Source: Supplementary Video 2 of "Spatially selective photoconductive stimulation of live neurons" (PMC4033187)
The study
The authors culture rat embryonic (E18) cortical neurons on silicon chips in a chamber for an inverted confocal microscope. Laser light locally lowers the resistance of the silicon, so voltage pulses applied across the chip can pass through the lit region near the cells.

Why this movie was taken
It belongs to calcium imaging of single cell bodies under pulse trains. From the file number and text, this should be a neuron on plain polished silicon; the file has no caption, and whether the train was 1, 5 or 10 Hz is not stated. Cells were loaded with the calcium dye Fluo-4 (brighter when calcium rises), shown in a rainbow colour map of intensity. The scan was zoomed onto one cell body, at low pixel resolution enlarged for display. A second laser was on at constant high power while 2 ms voltage pulses were delivered for about 5 s, started by hand. Printed clock 0 to 8997 ms, about 34 ms per frame. No scale bar is visible in the frames supplied.

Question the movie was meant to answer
Does the Fluo-4 signal in the cell body change during the recording, and if so, when and with what pattern?

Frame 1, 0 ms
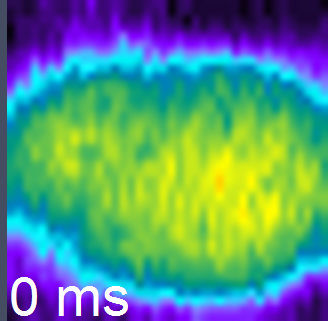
This is the cell body of a cultured cortical neuron, loaded with Fluo-4 and nearly filling the scan. Neurons generally hold cytosolic calcium near 100 nM, thousands of times below the level outside, because pumps and exchangers send it out of the cell or into the endoplasmic reticulum. When the membrane depolarises enough to fire, voltage-gated calcium channels open for milliseconds and calcium floods in; clearing it from the soma takes hundreds of milliseconds or more. The experiment asks whether pulses passed through laser-lit silicon depolarise this cell enough to trigger that entry. At about 34 ms per frame, spikes themselves are too fast to see, but their calcium transients should register, either separately or summed into a plateau, depending on pulse rate.

The neuron is probably at rest now, since the train is started by hand, though one frame cannot prove it. Fluo-4 gives an intermediate signal throughout the soma, strongest off-centre and falling toward the margin, where the cell is probably thinner. The brighter region may reflect greater thickness, more dye or the nucleus rather than higher calcium, because Fluo-4 is not ratiometric. The fine speckle is mostly detector noise, so only changes shared across the soma will be convincing.

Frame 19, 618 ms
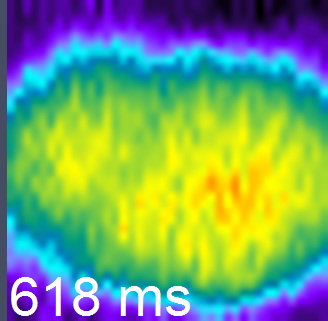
Calcium has begun to rise in the neuron's cytosol. Fluo-4 stayed level for about half a second, varying only by flicker, which supports the earlier reading of a resting cell. Between 515 and 618 ms it then brightened across the whole soma. The already strong off-centre region and the weaker opposite end rose together, and the dim margin also gained signal, so the cell looks slightly larger without having swollen.

A shared rise within about 100 ms fits depolarisation opening voltage-gated calcium channels around the soma, with calcium then spreading inward, rather than a slow leak or a local release from the endoplasmic reticulum. The first pulse of the train probably triggered it, but no pulse marker is shown, so a spontaneous spike or burst remains possible. Whether the signal now decays or climbs in further steps should help separate these.

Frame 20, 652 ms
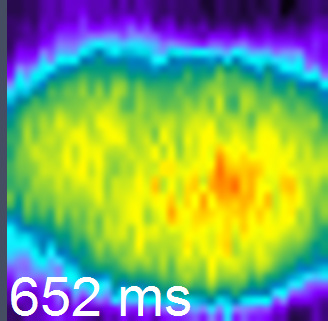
The neuron's calcium is still climbing across the whole soma, so the first rise is not finished. In the 34 ms since the last frame Fluo-4 gains in both strong regions, in the cytoplasm between them and most clearly at the margin, far beyond the earlier flicker. The step is slowing, however, and calcium is probably nearing a plateau.

Voltage-gated channels close within milliseconds of a spike, so a shared rise that is still adding signal about 75 ms after it began needs more than one brief opening seen instantly. Calcium that entered at the membrane is probably still mixing through the soma and binding Fluo-4; a few spikes, a longer depolarisation or some store release could also extend it. No decay is expected yet, because pumps, exchangers and buffers need far longer to clear a soma. Pulses at 10 Hz would be 100 ms apart, and slower trains wider still, so this interval is too short to tell a driven response from a spontaneous one.

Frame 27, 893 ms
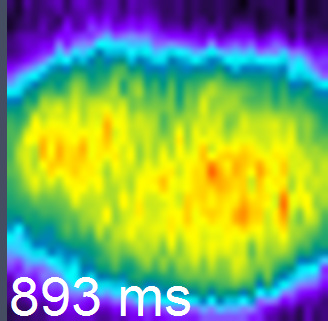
The neuron's calcium levels off across most of the soma, while the end opposite the off-centre peak goes on filling. By about 720 ms Fluo-4 has stopped rising at the original peak, in the cytoplasm beside it and at the margin, and all three hold nearly level through 893 ms. The opposite end, a more compact region, keeps gaining throughout: only about 60% of the gain it has reached by 893 ms was there at 652 ms.

The later gain is therefore local and lasting, not flicker. Calcium probably reaches this compact region more slowly than the rest of the cytosol, as an interior compartment far from the membrane channels would, or nearby endoplasmic reticulum may be releasing some. A nucleus is one candidate, but nothing here marks it.

Elsewhere the plateau means clearance by pumps, exchangers and endoplasmic reticulum is slow, and Fluo-4, itself a calcium buffer, prolongs the signal. Further small entries could also offset clearance, but no second whole-soma step appears. That could mean a single response within a slow train, or faster pulses adding too little to resolve. A spontaneous burst also remains possible.

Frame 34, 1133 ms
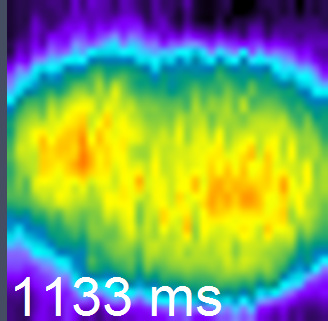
The neuron has begun to recover, but not everywhere at once. Fluo-4 at the original off-centre peak and along the margin holds until about 900 to 960 ms and then falls steadily, losing about a fifth of its gain by 1133 ms; the dim edge draws slightly inward as it fades. The compact region at the opposite end is still creeping upward and is near its highest level now, and the cytoplasm between the two hardly changes.

Extrusion and uptake are therefore outpacing any remaining entry in the bulk of the soma, while the compact region still receives calcium. That fits late filling of an interior compartment, with calcium evening out between regions.

No new shared step appears. A 5 or 10 Hz train would already have delivered several more pulses, so either they add only enough entry to slow this recovery or they are not evoking detectable entry. A 1 Hz train would bring its next pulse near 1.5 to 1.6 s, if the first caused the rise; a sharp increase then would favour stimulation over a spontaneous burst.

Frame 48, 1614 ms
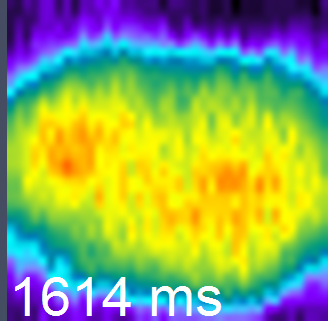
Calcium has stepped up again in the neuron, about one second after its first rise. Until 1545 ms the soma was slowly recovering: Fluo-4 went on fading in the broader off-centre region and, after about 1200 ms, also in the compact region and slightly in the cytoplasm between them, though much of the calcium gain remained. By 1614 ms both regions and the cytoplasm between them have brightened together, more than the preceding flicker.

A gradual fall followed by a shared rise within about 70 ms points to fresh entry, probably through voltage-gated channels reopened by another depolarisation, adding to calcium not yet cleared. The two onsets are about 1.0 s apart, as a 1 Hz train would produce, so a single spontaneous burst or a faster train with every pulse effective now looks less likely. One interval cannot exclude rhythmic spontaneous firing; another step near 2.5 to 2.7 s would strengthen the case for stimulation.

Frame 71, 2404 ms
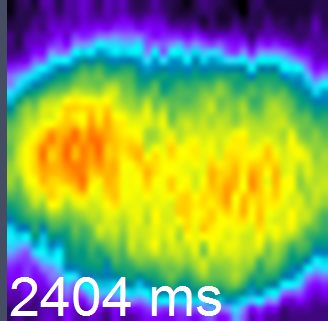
The neuron completes its second calcium rise and then begins to recover, with the compact region again running late. The step at 1614 ms was only the start: Fluo-4 in the broader region, the cytoplasm between the regions and the margin peaks by about 1720 to 1790 ms. The compact region jumps with them but keeps gaining until about 1990 ms, roughly 200 ms later, and has become the brightest part of the soma. This repeats the order of the first rise and probably reflects slow entry of calcium into that compartment, although store release beside it could look similar.

Recovery follows the same order. The broader region and margin fade clearly from about 1890 ms, while the compact region declines only after about 2060 ms and at 2404 ms is still brighter than at 1614 ms. Calcium there may clear more slowly because it lies far from membrane pumps or in the nucleus; dye concentration or thickness could exaggerate the difference but would not delay it.

No new shared step interrupts the decline, so 1 Hz pulsing still fits, and the next expected rise, near 2.5 to 2.7 s, is not yet due.

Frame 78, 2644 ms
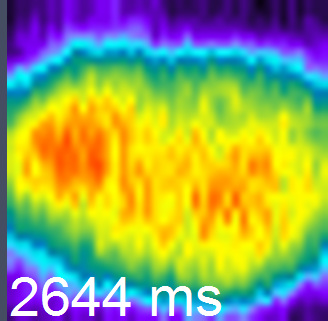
The neuron takes in calcium a third time, in the window predicted for a 1 Hz train. From 2404 to 2576 ms the soma shows little further recovery beyond flicker. Fluo-4 then brightens in both strong regions by 2610 ms and more clearly by 2644 ms, when the cytoplasm between them has joined in. As before, a rise shared across the soma within about 70 ms suggests a fresh depolarisation reopening voltage-gated channels rather than local release from stores.

The second and third onsets are about 0.96 to 1.1 s apart, matching the first interval. That regularity strengthens the case for pulse-driven entry, though rhythmic spontaneous firing could still mimic it without a pulse marker. Clearance evidently takes longer than a second, so each entry adds to calcium left from the last. A roughly 5 s train predicts further rises near 3.6 and 4.6 s, then uninterrupted recovery; that stop would be the stronger test.

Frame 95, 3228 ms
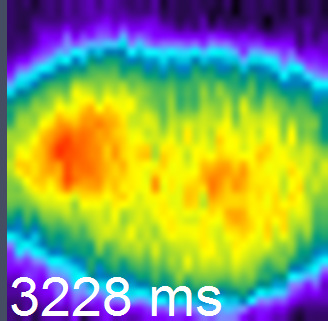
The neuron's third calcium rise peaks and gives way to recovery. Fluo-4 climbs until about 2747 ms in the broader region and the cytoplasm linking it to the compact one, with the compact region brightest around 2747 to 2850 ms. The broader region and linking cytoplasm then fade gradually, while the compact region stays bright to about 3125 ms and has visibly shrunk by 3228 ms.

A rise of 100 to 200 ms followed by a slower fall fits brief channel opening, then gradual removal by pumps, exchangers and endoplasmic reticulum uptake. The compact region outlasting the rest, as after the second rise, makes chance flicker an unlikely cause. It is probably a slower-clearing interior or nuclear compartment, although extra thickness or dye could also keep it brighter for longer.

No new shared step interrupts recovery, as expected between 1 Hz pulses; the next predicted rise, near 3.6 s, is not yet due.

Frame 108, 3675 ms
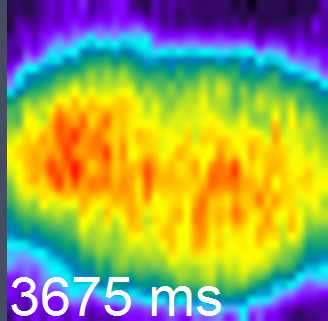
The neuron takes in calcium a fourth time, again when a 1 Hz train would be due. Recovery first continues: Fluo-4 fades across the soma until about 3434 ms and then roughly levels off to 3537 ms, with the compact region dimming too, so its slow clearance is now visible. By 3606 ms both regions have brightened slightly, and by 3675 ms the linking cytoplasm and the outer parts of the soma have clearly joined in. Third and fourth onsets are about 0.93 to 1.1 s apart, like the earlier pairs.

The linking cytoplasm and broader region now exceed their 3228 ms level, while the compact region has gained less. Entry across the surface membrane, with the compact region filling later, would explain this and its slower decay, though one noisy frame cannot establish a lag.

Four evenly spaced rises make pulse-driven channel opening the likeliest cause, but rhythmic firing remains possible until the train's end is tested.

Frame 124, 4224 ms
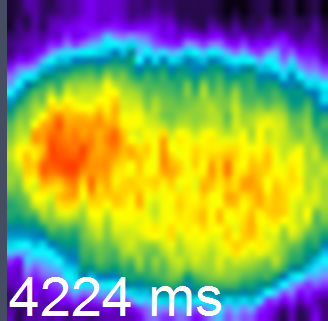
The neuron's fourth calcium rise peaks first in the broader region and linking cytoplasm, then in the compact region, before both recover. The first two are already near their highest Fluo-4 signal at 3675 ms and fade gradually after about 3778 ms. The compact region keeps gaining until about 3846 to 3949 ms, stays strong to 4121 ms and has clearly weakened by 4224 ms.

This lag of roughly 100 to 200 ms, seen across several frames, supports later filling of the compact region. In cultured hippocampal neurons under field stimulation, the nuclear calcium rise also trails the sub-membrane and central cytoplasm, and resting nuclear calcium is lower (PMC9795003). A nuclear compartment is therefore the leading guess. The nuclear envelope itself may not be the cause, since calcium uncaged in such neurons crosses it without measurable delay (PMC1950097); distance from the surface membrane could be enough. Delayed release from nearby endoplasmic reticulum could look similar, and no nuclear marker is shown.

No new shared step interrupts recovery, which still fits 1 Hz pulses; the next rise would be due near 4.6 s.

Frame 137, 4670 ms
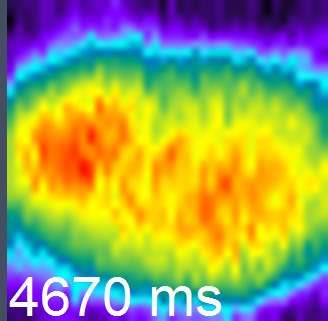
The neuron takes in calcium a fifth time, about a second after the fourth rise and when a 1 Hz train would be due. Until then, recovery continues slowly: Fluo-4 fades modestly across the broader region and linking cytoplasm, and the compact region dims and shrinks until about 4464 to 4602 ms. By 4670 ms signal has jumped across the soma, including its outer parts, within about 70 ms of the low point, again suggesting voltage-gated channels reopened by depolarisation.

The broader region and linking cytoplasm gain most, while the compact region has so far only regained roughly its 4224 ms level. That repeats the fourth rise and fits entry at the surface membrane, with a probably nuclear compartment filling later.

Five regular rises favour one effective pulse per second, though rhythmic firing remains possible. A hand-started train of about 5 s should now be ending; absence of a rise near 5.6 s would support stimulation, but one further pulse there could still fit a slightly longer train.

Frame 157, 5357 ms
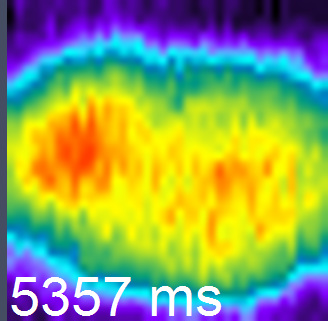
The neuron completes its fifth calcium rise and recovers in the same order as after the fourth. Fluo-4 in the broader region and linking cytoplasm is already near its peak at 4670 to 4773 ms, then fades, clearly so by 5014 ms. The compact region gains until about 4773 to 4911 ms, stays strong through 5254 ms and has dimmed by 5357 ms, as the outer soma also loses signal.

The repeated sequence makes the delay a property of the cell rather than flicker. It fits calcium entering at the surface and being pumped out or taken up from the cytosol first, while a probably nuclear compartment exchanges it more slowly. Dye that is brighter or thicker there could still exaggerate the persistence.

No shared step interrupts this decline, which argues against effective pulses faster than about one per second. The sixth expected time, near 5.6 s, has not arrived, so the train's end is still untested.

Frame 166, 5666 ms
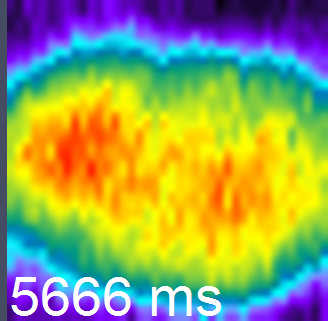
The neuron takes in calcium a sixth time, close to the 5.6 s mark. The soma first finishes recovering: Fluo-4 slips slightly lower in the broader region and linking cytoplasm until about 5495 to 5563 ms. By 5632 ms both have brightened, and by 5666 ms they are close to the level of earlier peaks and the gain has spread to the outer soma. The compact region has joined in but is further behind its earlier peaks, as expected if calcium enters at the surface and a probably nuclear compartment fills later.

The five intervals since the first rise together span about 5.0 s, averaging 1.00 s. Spontaneous firing is rarely so regular, so 1 Hz pulses reopening voltage-gated channels is now the strongly favoured cause. My earlier forecast of recovery after the 4.6 s rise was one pulse short; six pulses at 1 Hz span 5 s. The stopping test therefore moves to about 6.6 s, where no rise should occur if the train has ended.

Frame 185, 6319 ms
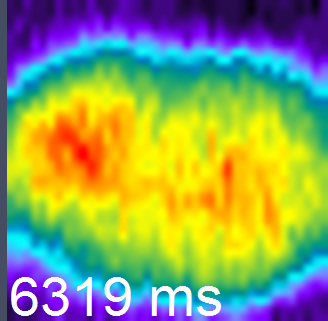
The neuron finishes its sixth calcium rise and begins clearing it, in the same order as after the fourth and fifth. Fluo-4 in the broader region and linking cytoplasm peaks by about 5769 ms, then fades gradually. The compact region was only about halfway through its rise at 5666 ms, when the others were nearly complete; it gains through 5769 to 5872 ms and stays strong, with some flicker, until about 6113 ms. It is weaker by 6216 ms and reduced to a smaller bright core at 6319 ms.

The lag is thus in when the compact region finishes filling rather than in when it starts. This still fits cytosolic calcium being pumped out or taken up first while a probably nuclear compartment exchanges it more slowly, though delayed store release is not excluded.

No second shared rise appears, so one effective depolarisation per second remains the simplest reading. Recovery this early looks the same whether or not the train has ended; the test at about 6.6 s is still ahead.

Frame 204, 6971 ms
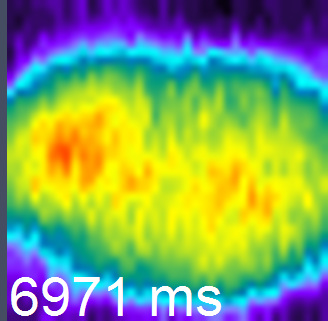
The neuron keeps clearing calcium through the time when a seventh entry was due, so the repeated responses appear to have stopped. Fluo-4 fades gradually across the soma from 6319 ms. It shows no shared step at 6662 or 6765 ms, when each earlier response would have been well under way, and by 6971 ms the broader region, linking cytoplasm and compact region are all weaker. The compact region now loses signal along with the rest, having held it longer after the rise, and remains the brightest part.

Six rises about one second apart, then none, match a 1 Hz train of about 5 s and make rhythmic spontaneous firing much less likely. A pulse that failed to excite the cell, or a spontaneous series that happened to end now, cannot be excluded without a pulse marker.

With channel opening apparently over, extrusion pumps, sodium-calcium exchange and endoplasmic reticulum uptake are probably now working without fresh entry. Continued decline past 7.6 s would strengthen this.

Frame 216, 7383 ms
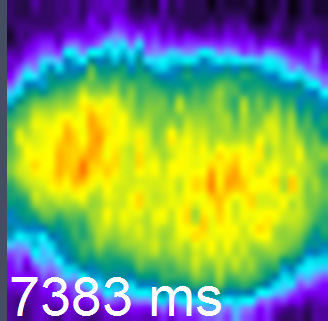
The neuron goes on clearing calcium across the whole soma, with no fresh entry. About 1.8 s have passed since the sixth rise began, a longer uninterrupted recovery than any between the six responses, which strengthens the case that the train has ended.

The loss is shared. From 6971 to 7383 ms Fluo-4 fades in the broader region, the linking cytoplasm, the margin and the compact region, each giving up roughly a tenth to a fifth of its remaining gain. The compact region, starting highest, loses the most signal, and its strong core becomes smaller and dimmer, so the two ends now look more alike. This fits calcium being removed from one connected pool, with the compact, probably nuclear, region draining into the cytosol. Recovery is slower than just after the sixth peak: pumps and exchangers generally work more slowly as calcium falls, and release from buffers, including Fluo-4 itself, probably stretches the tail. Thickness or dye loading may account for some of the contrast that remains.

The 7.6 s check is still ahead, so a single missed pulse near 6.6 s is not yet excluded.

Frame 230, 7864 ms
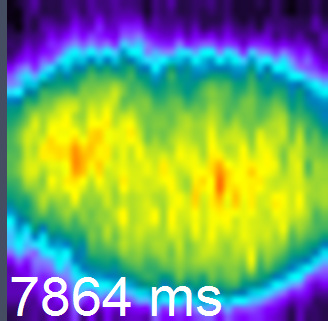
The neuron passes the 7.6 s check without a new calcium entry. Fluo-4 shows no shared step at 7624, 7692 or 7795 ms, when each earlier response would have appeared and spread across the soma. A single missed pulse no longer explains the silence: two expected times have now passed quietly, after six evenly spaced rises. Pulse-driven channel opening that stopped with the train is the best explanation, although a spontaneous series ending by chance remains possible without a pulse marker.

Recovery continues but is slower. The compact region's core flickers from frame to frame, yet its average still falls throughout, losing about a seventh of its remaining gain by 7864 ms. The linking cytoplasm fades until about 7624 ms and then holds, and the broader region barely changes. The bulk of the soma is therefore approaching a balance between remaining influx and extrusion, while the compact region is still draining. The two ends now look similar, so much of the compact region's earlier excess was probably calcium rather than fixed thickness or dye loading.

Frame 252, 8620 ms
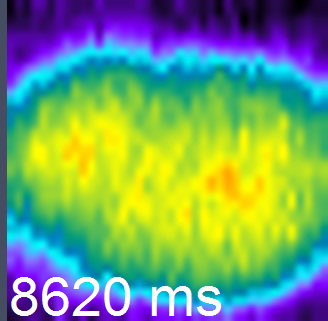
The neuron is settling, with a slow further loss of calcium and no sign of renewed entry. From 7864 to 8620 ms the compact region keeps dimming steadily, giving up about a fifth of its remaining gain, and it is now slightly dimmer than the broader region, restoring the order seen at rest. Fluo-4 in the linking cytoplasm and broader region drifts down a little until about 8200 ms and then only flickers. Much of the compact region's lingering excess has probably drained, as expected of a slowly exchanging, possibly nuclear, compartment.

Extrusion and uptake are probably now nearly balanced by the resting leak of calcium into the cytosol. Dye bleaching under continuous scanning could add a little to the slow fade, but it could not produce the earlier repeated rises and recoveries.

Quiet through the interval after 7.6 s adds to the evidence that the responses stopped with the pulse train. The next 1 Hz time falls almost exactly at this frame, so a rise beginning now would not yet be visible.

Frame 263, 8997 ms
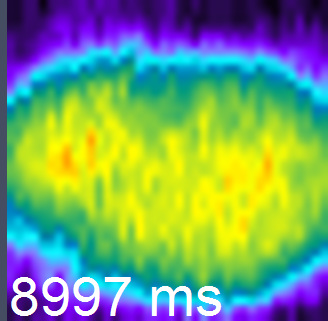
The neuron ends the recording with nearly steady calcium, no further entry and an unfinished recovery. From 8620 to 8997 ms, Fluo-4 only flickers: small bright spots change place within both regions, while the linking cytoplasm and margin hold their level. A rise due near 8.6 s should have spread across the soma by about 8.75 to 8.8 s, as the earlier ones did, but none appears. That makes three expected times without a response.

The recording therefore answers its question with six whole-soma rises, about one second apart from 0.6 to 5.6 s, then recovery and quiet. Brief voltage-gated calcium entry driven by a 1 Hz train is the best explanation, though no pulse marker or channel blocker confirms it. Influx and clearance now appear nearly balanced, but not at the starting level: every part of the soma remains brighter than before the first rise, by roughly a third of the gain at the sixth peak. Bleaching would lower the signal, so slow residual clearance or a lasting shift in calcium is likelier than a full return to rest.

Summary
A resting neuron keeps cytosolic calcium low by extrusion and endoplasmic reticulum uptake. Depolarisation opens voltage-gated channels, calcium enters faster than it is cleared, and Fluo-4 brightens. This soma stayed quiet for about 0.57 s, then showed six whole-soma rises starting near 0.6, 1.6, 2.6, 3.6, 4.6 and 5.6 s, on average 1.00 s apart. In the broader region and linking cytoplasm most of each rise took about 70 to 100 ms; decay was much slower, so new calcium added to what remained from the previous entry. The elevation built up over the first two rises, then approached a balance between entry and clearance: Fluo-4 is similar at 4224 and 6319 ms, at comparable stages of recovery. The compact region, possibly the nucleus, began rising with the rest but usually peaked later and stayed bright longer, most obviously after the first two rises. No rise followed near 6.6, 7.6 or 8.6 s. Calcium declined everywhere and nearly levelled off, but at the end Fluo-4 still holds roughly a third of its peak gain.

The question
Yes: somatic Fluo-4 changes in six regular steps about one second apart, from 0.6 to 5.6 s, on a raised baseline, followed by incomplete recovery. The movie answers when and with what pattern clearly. The resting signal at 0 ms, the jumps at 618, 1614, 2644, 3675, 4670 and 5666 ms, and the quiet frames after 6662 ms show it. It answers the cause only partly. The rhythm and its stop after about 5 s favour a 1 Hz train. The other three movies of this paper, of different cells, also show six rises about one second apart beginning at 0.5 to 0.65 s, which an external pulse train explains far better than spontaneous firing. None of them is an unstimulated control, however, and there is no pulse marker or channel blocker, so voltage-gated entry remains an inference; brief membrane leakiness caused by the pulses is another possibility.

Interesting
First, the two regions swap rank, and swap back. The broader one is brighter at 0 ms, the compact one dominates from the second rise to about 8 s, and the broader one is then slightly brighter again. Thickness alone is a poor explanation. The compact region probably accumulates or retains more calcium; I am moderately sure. The colour map is not calibrated, so the size of the difference is uncertain. A nuclear stain with ratiometric calcium imaging would test whether it is nuclear.

Second, the compact region usually peaks about 100 to 200 ms late, and later still in the first rise. Nuclear calcium lags in field-stimulated hippocampal neurons (PMC9795003), but uncaged calcium crosses their nuclear envelope without measurable delay (PMC1950097), so distance from the membrane or store release may matter more than nuclear pores. I am fairly sure of the lag but not its mechanism. Fast line scans, with ryanodine-receptor block or store depletion, would separate them.

Third, Fluo-4 ends above its starting level in every region. Bleaching would lower it and the cell did not drift sideways, so residual calcium is likely, though focus drift or a lasting effect of the pulses is possible. Longer recordings with a calcium-insensitive dye and laser-only and pulse-only controls would help.

